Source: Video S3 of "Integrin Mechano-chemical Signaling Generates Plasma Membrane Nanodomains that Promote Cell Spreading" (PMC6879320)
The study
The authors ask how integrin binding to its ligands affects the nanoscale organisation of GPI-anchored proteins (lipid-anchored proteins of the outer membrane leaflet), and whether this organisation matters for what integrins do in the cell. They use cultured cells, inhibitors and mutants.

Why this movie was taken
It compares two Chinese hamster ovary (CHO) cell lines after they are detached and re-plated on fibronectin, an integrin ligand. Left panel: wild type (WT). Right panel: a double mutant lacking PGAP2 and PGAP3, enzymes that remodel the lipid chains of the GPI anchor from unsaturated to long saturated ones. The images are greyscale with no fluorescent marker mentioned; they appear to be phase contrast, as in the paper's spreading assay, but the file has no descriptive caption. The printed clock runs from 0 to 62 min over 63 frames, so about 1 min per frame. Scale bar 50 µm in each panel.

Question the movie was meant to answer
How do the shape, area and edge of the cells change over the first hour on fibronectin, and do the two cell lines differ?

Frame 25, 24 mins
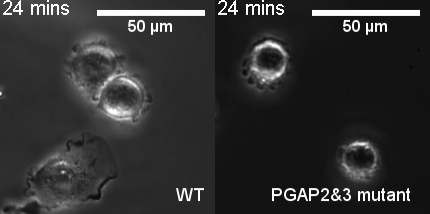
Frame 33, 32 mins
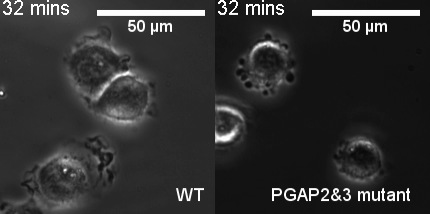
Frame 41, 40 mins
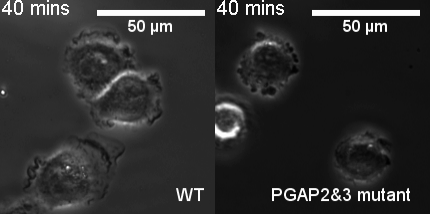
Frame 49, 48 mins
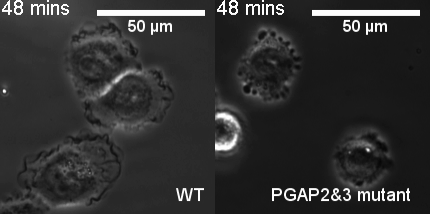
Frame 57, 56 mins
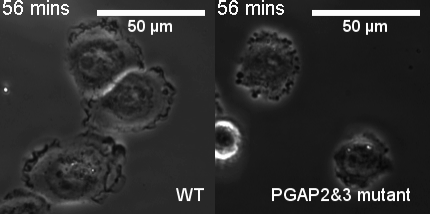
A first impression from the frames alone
WT edges pass through a brief knobbed stage before ruffling; the upper mutant seems to stay in that stage. Seen: the WT pair carries dark knobs at its free edges at about 20-30 min while flattening, then replaces them with continuous ruffled margins from about 31-40 min. The upper mutant carries similar but rounder knobs from 18 min and still has them at 62 min, without a broad lamella. Inference: loss of PGAP2 and PGAP3 may not create a new kind of edge but may block a bleb-to-lamellipodium switch that WT cells complete in about 10 min. This fits membrane detachment outcompeting branched actin at the edge. Few cells, and WT knobs may be small ruffles seen at low resolution.

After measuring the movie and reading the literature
One mutant cell keeps blebbing; shared stage unproven
One of two fully visible mutant cells keeps a rim of small round knobs for about 45 minutes, as the paper already says ("bleb-based spreading"), but it is not shown that the brief knobs on two of three normal cells are the same thing, or that mutants are stuck in a normal stage.

The tests that would decide this claim cannot be run on the movie: no actin, ezrin or Arp2/3 signal, no inhibitor, no rescue cell in phase contrast, and only three WT and two fully visible mutant cells. The one further test that could be run, scoring round dark spots at the rim, went against the WT half.

What is seen. A rounded cell landing on fibronectin can advance by blebs or by a thin actin sheet. By eye, two of three WT cells carry small dark knobs at their free edges from about frame 19-22 and later have continuous ruffles. The change takes about 15-30 minutes, not 10. The third WT cell forms a smooth sheet over frames 15-22 with no clear knobs. One of two full mutant cells has a rim of round knobs from frames 18-20 to 63, renewing over minutes. The other mutant has few, declining round spots and later elongated folds. A cropped third mutant is knobbed late.

Measured roundness separates the upper mutant (2.2-5.0 round spots per frame after frame 25) from the WT pair (0-1.0, with no clear rise in the claimed stage). An earlier measure also lacked a WT peak, and late dark-object lengths were alike in the upper WT and upper mutant cells. So the WT knobs may be mainly small ruffles or lobes; faint knobs on the halo could be missed. One WT knobbed area visibly becomes a lobe and then a curled ruffle (frames 28-32).

Other movies. In TIRF, three of three WT or rescue cells change from lobed contacts to a smooth sheet within a few minutes; the one mutant does not, but is spiky rather than knobbed. The source figure gives P0 a few minutes, much shorter than the WT knobs here.

Known already. The paper says that mutants lack protrusive lamellipodia, spread by blebs in this movie, miss P1, and need clustering to progress to P1. Early blebbing followed by continuous protrusion is known in fibroblasts, where suppressing the blebs did not stop later spreading, so blebbing need not be a required step.

Conclusion. Persistent knobs in one mutant are real and match the paper. That they are a prolonged WT stage is not excluded (0.2 as a new result), and the membrane-detachment mechanism is untested. I claim nothing for the genotype beyond these cells. Interest is low.

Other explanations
(1) WT knobs are mostly small ruffles or lobes seen coarsely, not blebs (about 0.55). For: few isotropic spots, lobe curling into a ruffle at 28-32, crescents at the TIRF edge. Against: a few are round by eye; 1 min sampling and 0.46 um pixels cannot exclude mixed blebs.
(2) Upper mutant is one variable or unhealthy cell (about 0.2). For: lower mutant not knobbed late. Against: cropped third mutant is knobbed; the paper generalises bleb-based spreading.
(3) Slow attachment delays one common sequence (about 0.3, overlaps the WT-stage claim). For: lower mutant flattens late, and its round spots decline. Against: upper mutant is flat by frame 53 and still knobbed.
(4) Membrane detachment outcompeting branched actin: untested. Arp2/3 inhibition gives blebs in MCF10A; CK666 in the source was tested on GPI clustering, not edge type.
(5) Display or focus artefact: unlikely for the mutant knobs.

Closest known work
PMC6879320 (source, opened in passages): same mutant, same movie, bleb-based spreading and missing P1. Differs: no mention of WT knobs.
PMC2581916 (opened in passages): nearest outside paper. Fibroblast early spreading is dominated by ROCK-dependent blebbing, then continuous protrusion. Differs: no GPI mutant; suppressing early blebs did not stop later isotropic spreading.
PMC4773234 (opened in passages): newly seeded mesenchymal precursors show only blebs, later lamellipodia with blebs. No GPI mutant.
PMC4072770 (opened in passages): Arp2/3 inhibition removes persistent lamellipodia and raises blebbing; about 10% of WT cells show small bleb-like protrusions.
PMC7028084 (search abstract only): partial Arp2/3 loss causes blebbing in T cells.
Left as new: only the untested proposal that the PGAP2/3 mutant prolongs a WT edge stage.

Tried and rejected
Local-variance area included halo and used a wrong pixel size. First dark-object detector locked onto overlay text. Masked version merges neighbouring knobs, clips the upper WT cell, and its right WT polygon included the lower cell; that series is not used. Polar correlation for the upper WT cell is corrupted by the scale-bar label, so no WT turnover comparison is claimed; the lower WT trace (0.88 at 1 min) is also mixed with interior texture. Corrected round-spot detector went against the WT half. It may miss faint knobs seen against the bright halo. Tests that cannot be run here: actin, ezrin or Arp2/3 markers, CK666 or myosin inhibition, rescue cells in phase contrast, and many cells aligned to touchdown. Searches found no other PGAP2/3 bleb-to-lamellipodium report; open-licence coverage only.

